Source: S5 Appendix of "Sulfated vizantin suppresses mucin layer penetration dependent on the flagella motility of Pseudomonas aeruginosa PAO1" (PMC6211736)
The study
The authors test whether sulfated vizantin, a soluble derivative of an immune-stimulating glycolipid, affects flagellar motility of the bacterium P. aeruginosa. They use mucin penetration, swimming plates, cell tracking, flagellin (FliC) assays and gene expression.

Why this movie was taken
It is the untreated wild-type condition of the cell-tracking experiment; companion movies show PAO1 with 100 µM sulfated vizantin and a flagellin deletion mutant (ΔfliC). PAO1 was incubated for 3 h at 37°C without the compound, mixed with 0.5% GTG agarose gel, loaded onto a slide and recorded on an EVOS microscope with a 100× objective. Single panel, greyscale; no fluorescent marker is described. The recording is stated to cover 20 s; no clock or scale bar is visible in the two frames seen. For the analysis, cells were tracked with MTrackJ in ImageJ and those moving faster than 1 µm/s were counted, at about 30 cells per field.

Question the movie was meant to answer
How do individual untreated PAO1 cells behave over 20 s in this preparation: which change position, which do not, and how fast?

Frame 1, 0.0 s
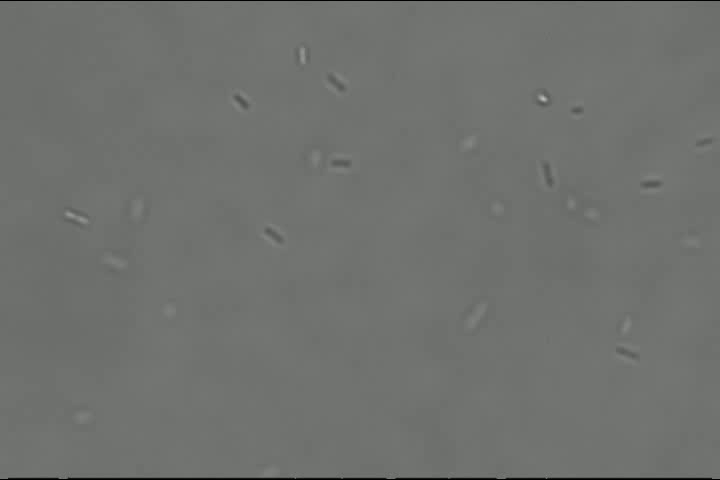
These are single cells of *Pseudomonas aeruginosa* PAO1, a rod that normally swims with one polar flagellum. In other work, a proton-driven rotary motor at the pole turns a helical FliC filament. Reversing the motor switches the cell between being pushed and being pulled, so it runs, pauses and reverses, often at tens of µm/s in liquid. Here the cells sit in 0.5% agarose, whose mesh and drag may slow or trap cells even if their motors work. Type IV pili can also move cells, but only slowly and along surfaces, so fast, directed runs would point to the flagellum, while jitter in place would fit Brownian motion.

The movie sets the untreated baseline: what share of cells travels, and how fast, before comparison with sulfated vizantin and ΔfliC.

At the start, about 25 separate cells are scattered at several depths, the sharp rods near the focal plane and the pale, blurred ones above or below it. They point in many directions, with no clumps or shared alignment. The compact bright spot is probably a rod tilted toward end-on. The filaments are too thin to see here, and one frame cannot tell swimmers from stationary cells; displacement in later frames must do that.

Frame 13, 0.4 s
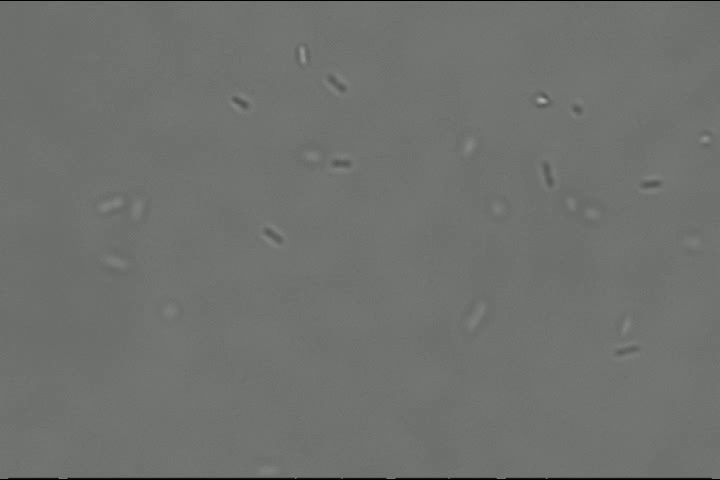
Flagellar swimming is already visible in part of this population. The blurred cell near the lower left goes about three body lengths in under 0.2 s and leaves the field. If a rod is about 2 µm long, that is probably tens of µm/s, far too fast for pili or Brownian drift, so agarose does not stop every cell.

The sharp rod at the far left also travels, but less directly: it swings nearly end-on, drops out of focus, and changes heading repeatedly, ending little more than one body length away. Its polar motor is probably switching or its flagellum is meeting obstacles.

Other cells turn almost in place. The rod near the right edge tips nearly end-on within about 0.1 s, a turn fast enough to suggest a working motor on a held cell. The lower-right rod swings more slowly, which Brownian rotation could explain. Most remaining cells keep position and orientation, perhaps trapped, stuck or with idle motors.

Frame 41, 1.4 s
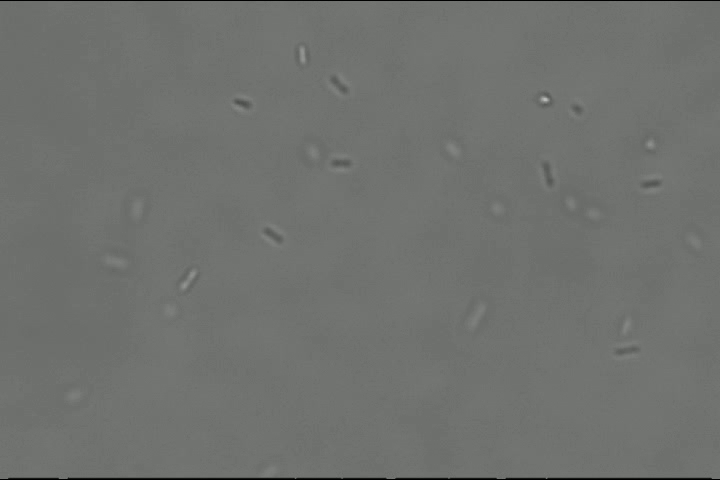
The swimmers show stop-and-go motility. The rod at the left reorients near its starting place until 0.7 s, then covers about three to four body lengths by 0.9 s. It slows abruptly and swings through roughly a right angle with little further travel. This run, pause and turn fits a polar motor switching or stopping between bursts, though the flagellum snagging on the agarose could look the same.

Another cell enters view at the lower left by 1.2 s, probably from outside the focal depth, and moves about three body lengths in under 0.2 s. The right-edge cell, which I suggested was held, in fact travels: it advances steadily by about two body lengths from 0.7 s, several times slower than those bursts.

A blurred cell in the upper middle and the near-end-on bright rod wobble in place, possibly loosely tethered or only Brownian. Most sharp rods remain fixed, so the untreated population is clearly mixed.

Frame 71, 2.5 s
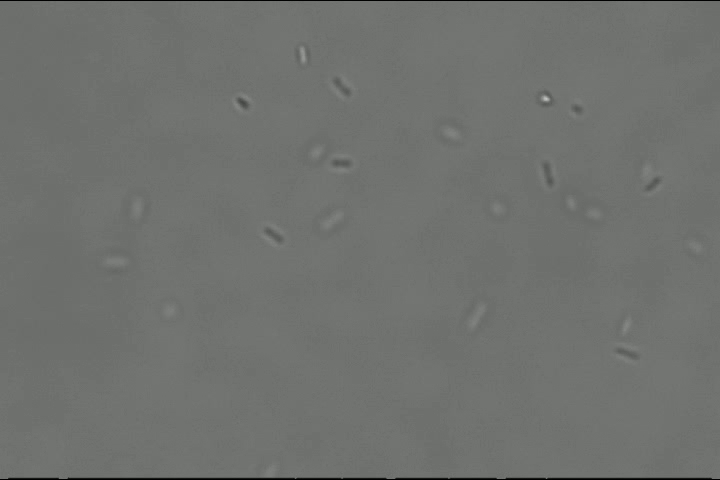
The left-hand swimmer repeats its pause, turn and run cycle. It pivots almost in place until 1.6 s, accelerates, covers about seven body lengths by 2.3 s, then slows without clearly stopping. Its fastest stretch is probably above 20 µm/s, assuming a 2 µm rod, and agrees with flagellar thrust. As it fades out of focus, it passes a sharp, stationary rod without shifting it, so the two are probably at different depths.

The cell that came in from the right edge halts and stands nearly end-on until about 2.3 s, then moves down beside the sharp rod on the right. That rod, still until then, swings about 30° between two camera images near 1.7 s and keeps its new angle. Flow or contact from the neighbour could have turned it, but neither is visible.

The blurred upper-middle cell now looks motile, correcting my earlier tethered-or-Brownian reading: it jumps about one body length by 2.0 s and comes most of the way back by 2.3 s, turning as it goes. That is too fast for diffusion and suggests motor reversal.

The lower-left cell leaves in steps by 2.1 s, and the lower-right rod rotates slowly about a fixed centre. Most others stay put, so immobility alone cannot distinguish idle motors from trapping.

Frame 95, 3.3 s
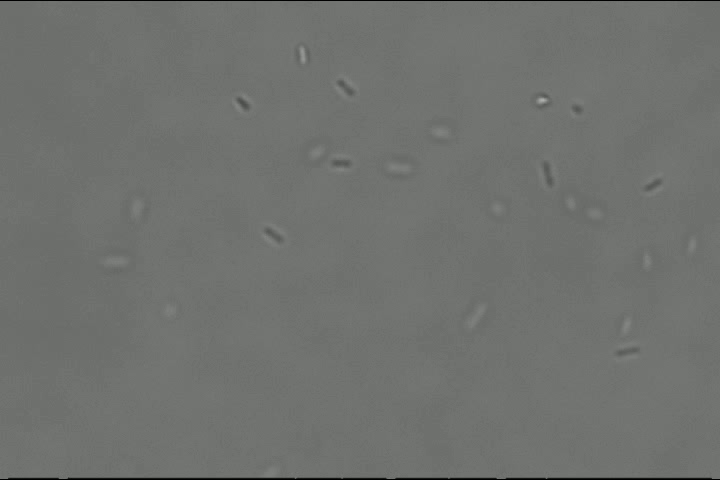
The left-hand swimmer makes another burst, then parks. It picks up speed from 2.6 s and covers about one and a half body lengths in each of its two fastest camera steps, ending by 2.9 s, probably near 25 µm/s for a 2 µm rod. It then stops travelling but keeps turning, swinging more than 30° by 3.3 s. A motor pause or switch, or a flagellum caught in the gel, would fit.

A blurred cell swims past the sharp rod on the right, going about four body lengths unevenly, on average around 10 µm/s. It is the cell that had come in from the right edge and stood end-on, so that stop was only a pause. Thrust or local drag seems to differ between swimmers.

A different cell near the right edge, in view since the start, flips orientation repeatedly while moving less than half a body length. The upper-middle cell also turns sharply by 2.9 s, but drifts only about half a body length. The near-end-on bright rod alternates between compact and elongated roughly every 0.4 s, so it may be tethered at one pole and spun by its motor, although sparse sampling could distort that rhythm.

The lower-right rod rotates slowly in place, and most others remain fixed.

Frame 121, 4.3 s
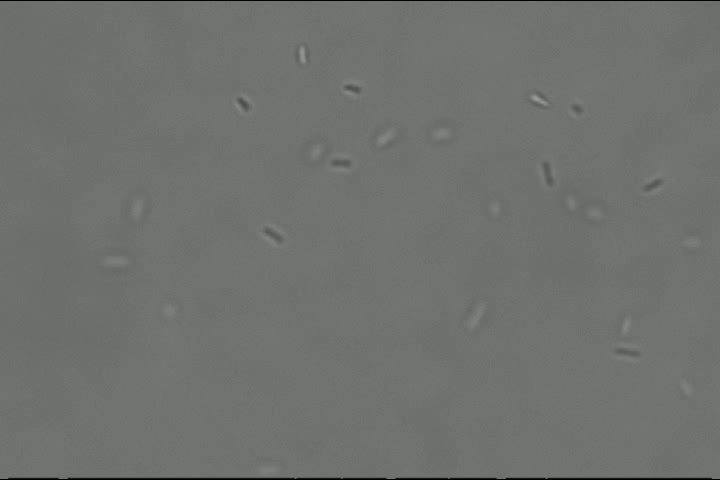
A swimmer takes a detour through turn, run and partial return. The blurred rod beside the central sharp one, the parked left-hand swimmer, pivots nearly 90° by 3.8 s, then runs about two body lengths along its new axis by 4.1 s, probably near 20 µm/s at its fastest for a 2 µm rod. By 4.3 s it has swung about 40° and come back over half a body length, as expected if its motor reversed, though a flagellum snagged in the gel could recoil similarly.

The right-hand swimmer instead sustains a smooth, curving run of about seven body lengths, near 14 µm/s on average. It slows around 4.0 s but does not visibly stop. The right-edge cell keeps flipping without travelling, so active turning need not yield displacement.

A previously still sharp rod near the top swings about 40° and shifts slightly, perhaps loosely held or Brownian. The near-end-on bright rod now flickers irregularly, weakening my 0.4 s rhythm and the tethered-spinning reading. Most others stay fixed.

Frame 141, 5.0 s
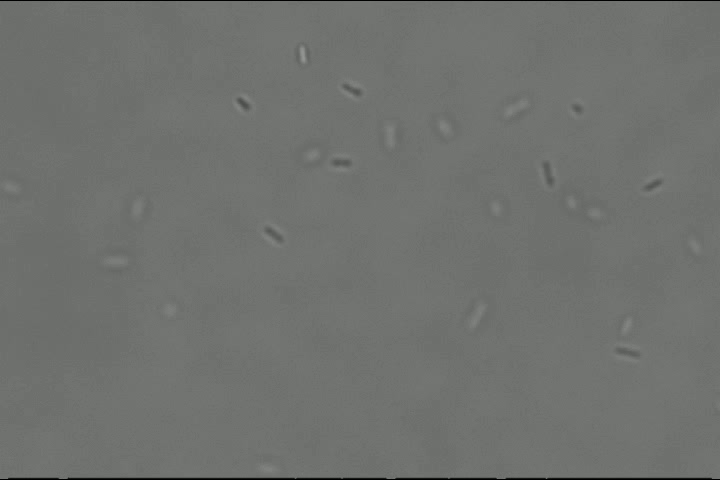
Run-and-reverse swimming is now clear in the rod beside the central sharp one. It travels about two body lengths out, slowing from 4.6 to 4.7 s, then returns almost to its start by 5.0 s. The return probably reaches about 20 µm/s for a 2 µm rod. A polar motor switching between pushing and pulling explains this; elastic recoil from the gel is less likely over so long a path, though not excluded.

The near-end-on bright rod corrects my tethered reading: it tips out of its pose after 4.7 s and moves about one body length by 5.0 s, leaving the focal plane. It was probably a live swimmer held briefly, so some apparently fixed cells may have working motors.

The blurred upper-middle cell is still until 4.7 s, then turns sharply with little travel. The right-hand swimmer exits the field after 4.7 s, another cell appears at the left edge, and the right-edge cell keeps flipping in place. Most sharp rods remain fixed.

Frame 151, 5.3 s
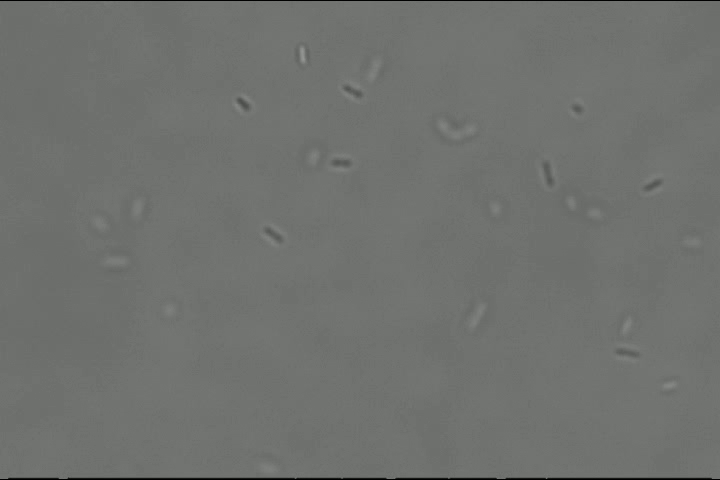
Several swimmers now run at once, at different speeds, so thrust or local gel resistance still seems to vary from cell to cell. The cell that appeared at the left edge is fastest, covering nearly four body lengths in 0.3 s along a smooth curve, probably about 25 µm/s for a 2 µm rod. The rod that had just run out and back overshoots its starting place: it runs on for two to three body lengths past the central sharp rod, then swings its axis by roughly 40°, perhaps at a motor switch or an obstacle.

The third is the rod that had stood bright and nearly end-on in the upper right. Now flat and out of focus, it glides about two body lengths along its axis, at an even pace near 14 µm/s, so its long stop had left its motor working. It ends pole to pole with the stationary upper-middle cell, forming a V. These are two cells meeting or overlapping in projection, and the stationary one is not visibly pushed.

Another cell appears at the lower right, probably the right-hand swimmer returning, then slows and turns. The right-edge cell and the small blurred one beside the central rod turn without travelling, while most sharp rods stay fixed.

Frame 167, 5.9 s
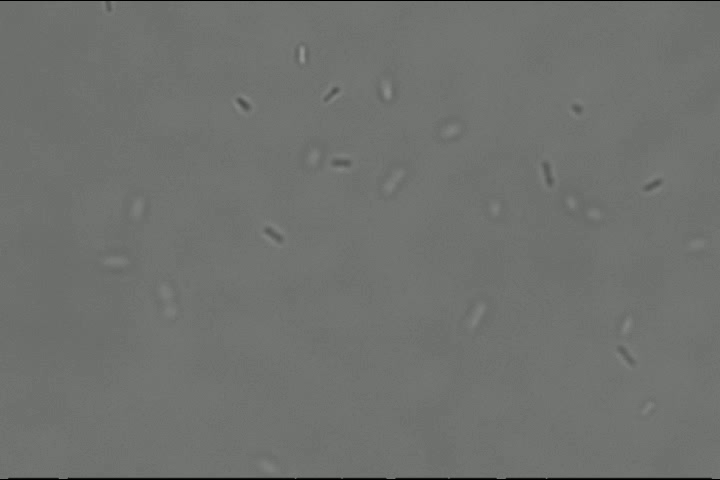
Swimmers are passing other cells without being stopped. The rod that formed the V keeps its heading and speeds up slightly, covering about five body lengths past the stationary upper-middle cell, near 18 µm/s for a 2 µm rod. The V was therefore most simply a crossing, not adhesion. The upper-middle cell swings sharply during the pass, perhaps disturbed by it or driven by its own motor.

The cell from the left edge goes four to five body lengths but slows by 5.9 s beside a stationary cell, where lower thrust, gel drag or that neighbour could be responsible.

Near the top, the swimmer that had run out and back turns through large angles with little travel. The sharp rod beside it stays nearly still until 5.7 s, then jumps about one body length and reorients by more than 60°, so it was probably a paused or briefly trapped swimmer.

The lower-right sharp rod turns about 30° between 5.6 and 5.7 s, which makes Brownian rotation less convincing but still possible. Most other sharp rods remain fixed.

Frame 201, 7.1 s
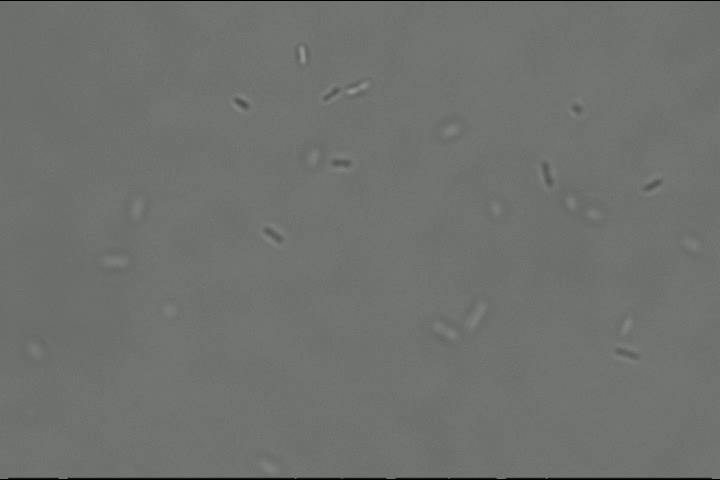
Swimming here includes sharp changes of course that are not simple reversals. The cell that formed the V runs past the middle of the field for about four to five body lengths until 6.5 s, almost stops while its axis swings by roughly 60°, then departs along the new axis. In liquid, P. aeruginosa reversals turn it nearly straight back and pauses mostly keep its heading (PMC4817248). In soft agar, cells caught in a pore turn during the pause and leave at any angle (PMC13188907), so a gel-induced pause probably fits this turn best.

The cell from the left edge was only briefly slowed beside its neighbour: it passes, bends round and covers about three body lengths between 6.3 and 6.5 s, probably near 30 µm/s at its fastest for a 2 µm rod. It then brakes and stops at the far left by about 7.0 s. A sharp rod entering at the top crosses to the left edge at about 14 µm/s, so swimmers also occupy the plane where most sharp rods stay fixed.

The turning cell near the top stands end-on at 6.3 s, then shifts to lie beside a still rod. The lower-right rod rotates again only after 6.7 s, still plausibly Brownian.

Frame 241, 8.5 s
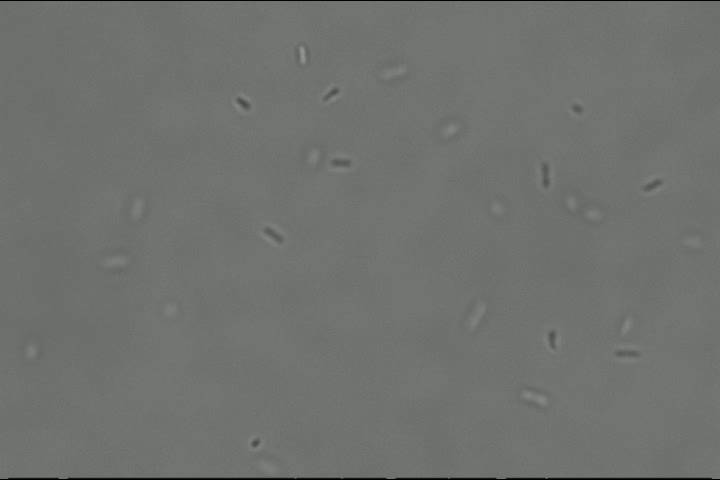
Two swimmers stop, and one shows how a still cell can arise in the focal plane. A rod entering at the lower right runs more than four body lengths between 7.6 and 8.0 s, near 20 µm/s for a 2 µm rod. It comes into sharp focus, then nearly stops and keeps turning. Its motor may have paused, or the cell may have met glass or dense gel. Some of the fixed sharp rods could therefore be arrested swimmers.

The swimmer near the middle slows more gradually, from about 20 µm/s to a halt by 7.8 s, then rocks in place.

Near the top, the rod lying against a still neighbour rocks until 8.3 s, then darts off along its axis and out of focus, so it was not firmly attached. A tilted cell entering at the bottom creeps along at only about 5 µm/s. The right-edge cell turns well over 90° without travelling. The lower-right rod rocks back and forth, as Brownian rotation would predict; most others stay fixed.

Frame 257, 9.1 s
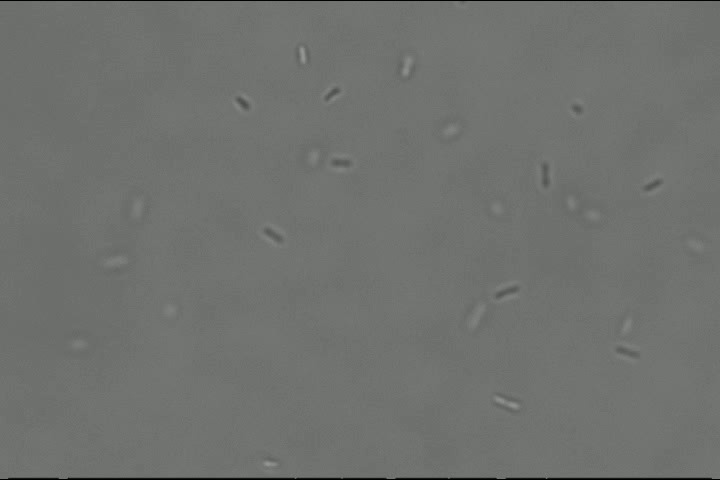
Halted swimmers restart, showing that here a stop can be a pause rather than lasting arrest. The sharp lower-right rod, the one that stopped by 8.0 s, holds position until nearly 8.7 s, then travels about three body lengths by 9.0 s. Its first step is probably above 20 µm/s for a 2 µm rod; it swings its axis as its path curves, then halts again. Renewed flagellar thrust or release from a gel snag would fit, while firm attachment would not.

At the far left, the cell that had braked there by 7.0 s has stayed put for almost two seconds. It stands nearly end-on, tips over and sets off after 8.9 s, briefly near 20 µm/s. The swimmer that came to a halt lower down by 7.8 s also moves again, gliding about one and a half body lengths into focus before stopping. The tilted bottom cell moves about one body length, ending over a blurred neighbour, but contact is uncertain.

Near the top, a blurred rod turns through large angles with little travel. The lower-right rod that earlier rocked in place swings about 30° and partly returns, sudden for Brownian rotation but not beyond it. Most other sharp rods remain fixed.

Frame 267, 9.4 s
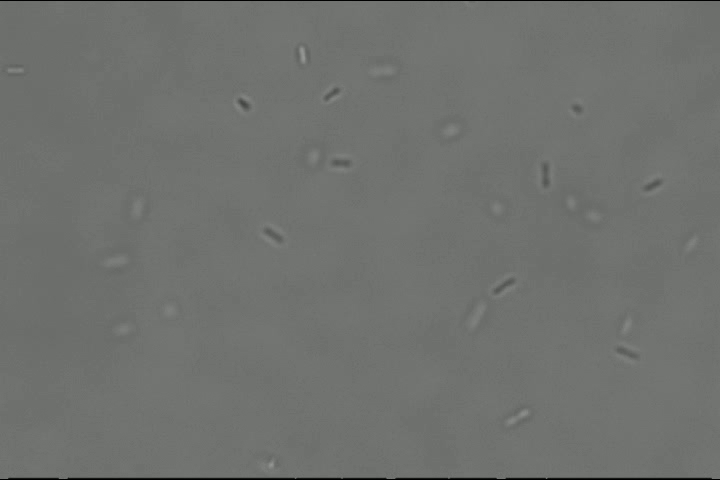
Turning and travelling separate again among the untreated cells. A sharp rod in the lower right, probably one that had just halted, shifts under one body length in the first 0.1 s and swings its axis by about 50°. It then pivots another 30-40° and back with almost no travel. The blurred rod near the top turns through about 90° as it fades from focus, moving only about one body length along a bent path. Motor switching with thrust but no sustained run would fit both, as would a flagellum caught in the gel.

By contrast, a blurred cell at the lower left, probably the one that set off after 8.9 s, keeps a nearly straight course for about two body lengths, near 14 µm/s for a 2 µm rod. Another rod enters at the upper left in sharp focus, at a similar speed.

The right-edge cell flips once, by roughly 90° within about 0.1 s, then holds. The long-rocking rod rotates about 15° and drifts a third of a body length, still within Brownian range. Most other sharp rods remain fixed.

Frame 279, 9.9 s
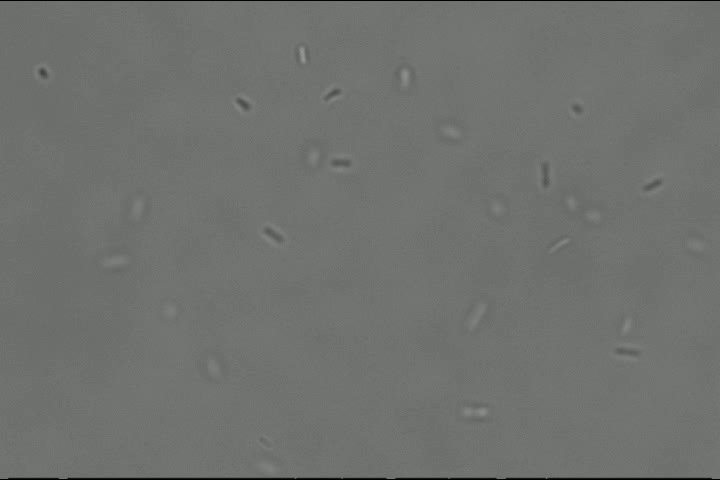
Swimmers speed up, brake and change direction within half a second, so one cell's speed is not constant. The blurred lower-left cell keeps about 14 µm/s (for a 2 µm rod) past a stationary neighbour until 9.8 s, then bends and roughly doubles its speed. Stronger thrust or a looser patch of gel could explain this. The rod entering at the upper left does the opposite: it stops by 9.6 s and tips nearly end-on, as if its motor paused or it met an obstacle.

A sharp rod right of the middle bursts past a stationary blurred cell between 9.5 and 9.6 s, probably above 20 µm/s. A similar rod appears beyond that cell at 9.9 s, but is missing at 9.8 s, so a reversal is unproven. A lower rod moves in two one-body-length steps, rocking between them.

The blurred rod near the top flips by nearly 90° three times with only about one body length of net travel, and the right-edge cell also keeps turning. Most sharp rods remain fixed.

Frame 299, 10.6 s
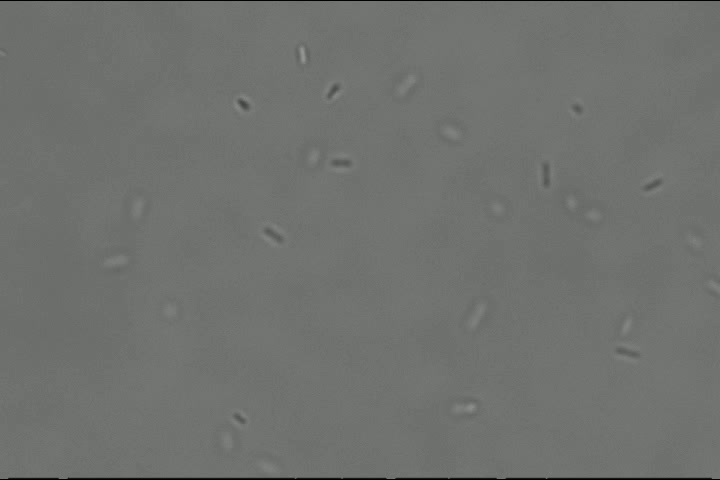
Two stopped swimmers restart, so even complete standstill can be temporary. The upper-left cell, which stood nearly end-on, stays parked until 10.4 s, then tips over and departs across the nearby edge within about 0.2 s. A faint rod near the bottom holds until about 10.3 s, then travels nearly two body lengths into focus. Renewed motor rotation or release from the gel could explain either.

The sharp rod right of the middle accelerates instead. It covers less than a body length in its first step and about one and a half in later ones, probably above 20 µm/s for a 2 µm rod, curving past a stationary cell and out of focus before leaving. This smooth arc suggests continuous thrust, not repeated switching.

A blurred lower-left swimmer runs four to five body lengths, brakes by 10.5 s and backs up about half a length or more, fitting motor reversal or gel recoil. The right-edge and upper blurred cells keep turning without travelling; most other sharp rods stay fixed.

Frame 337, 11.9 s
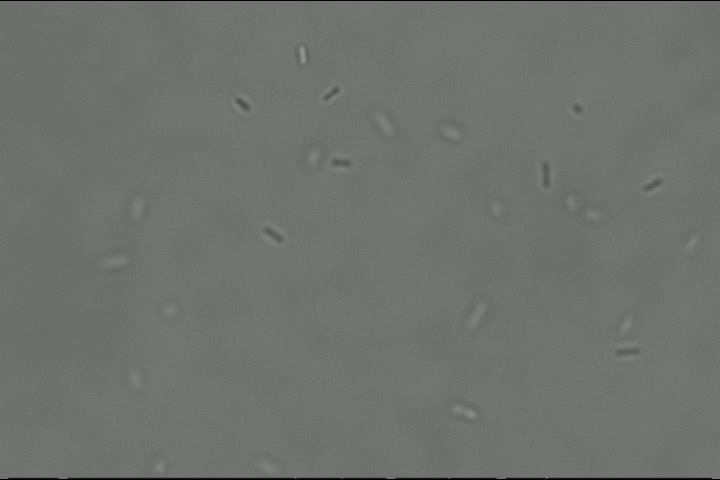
Turning on the spot gives way to travel in one untreated cell, showing that the two behaviours can be phases of the same swimmer. The blurred cell near the top swings round with little displacement until about 11.7 s, then runs about three body lengths down past the sharp rods, reaching about 20 µm/s for a 2 µm rod. Its motor was probably already working during the turns, with switching or a gel snag preventing a sustained run. In soft agar and agarose, confined P. aeruginosa cells do turn repeatedly before escaping (PMC13188907).

At the lower left, two swimmers come close, overlap or nearly touch by 11.0 s, then separate, so they did not adhere. One moves off slowly and leaves focus; the other stands nearly end-on at 11.2 s and barely moves until 11.5 s. Both then move away, at least one probably near or above 20 µm/s, though their proximity makes identities uncertain.

The right-edge cell still flips without travelling. The lower-right rod rocks by about 15°, within Brownian range, and most sharp rods remain fixed.

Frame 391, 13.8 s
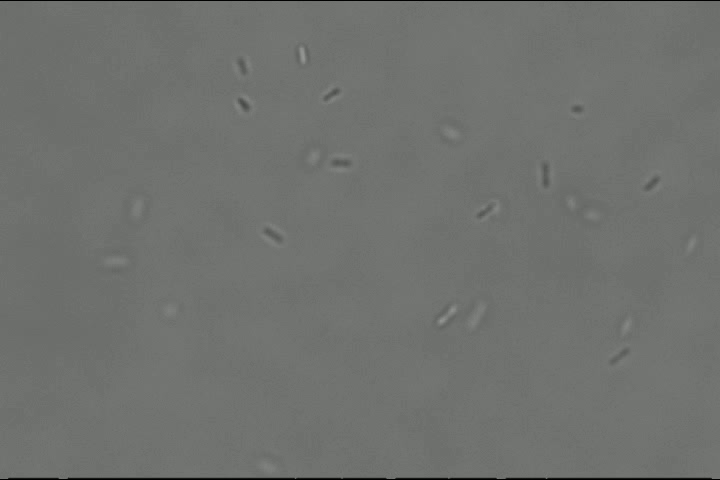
Encounters between swimmers and stationary cells stay brief and do not hold the swimmers. A lower-left cell, probably one of the pair that separated earlier, passes a still, blurred cell by 12.6 s, covers three to four body lengths by 12.9 s (at least 20 µm/s for a 2 µm rod) and continues upward into sharp focus. It slows beside a fixed sharp rod at 13.5 s, then moves on. The neighbours are not shifted, suggesting separate depths or firm trapping.

The bottom cell turns slowly until 12.9 s, then runs three body lengths and lines up end to end with a still, blurred rod. It swings away and is apart by 13.8 s, so this resembles neither division nor adhesion.

The swimmer from the upper middle runs intermittently, then stands end-on at 13.5 s and tips flat beside another still cell, fitting a motor pause or obstacle.

The lower-right rod rocks until 13.4 s, then turns through about 140°, apparently in one direction, within half a second. That is far beyond Brownian rotation, so its motor probably works although it stays in place. The right-edge cell, after flipping almost continuously, locks at one angle from about 13 s. Most other sharp rods remain fixed.

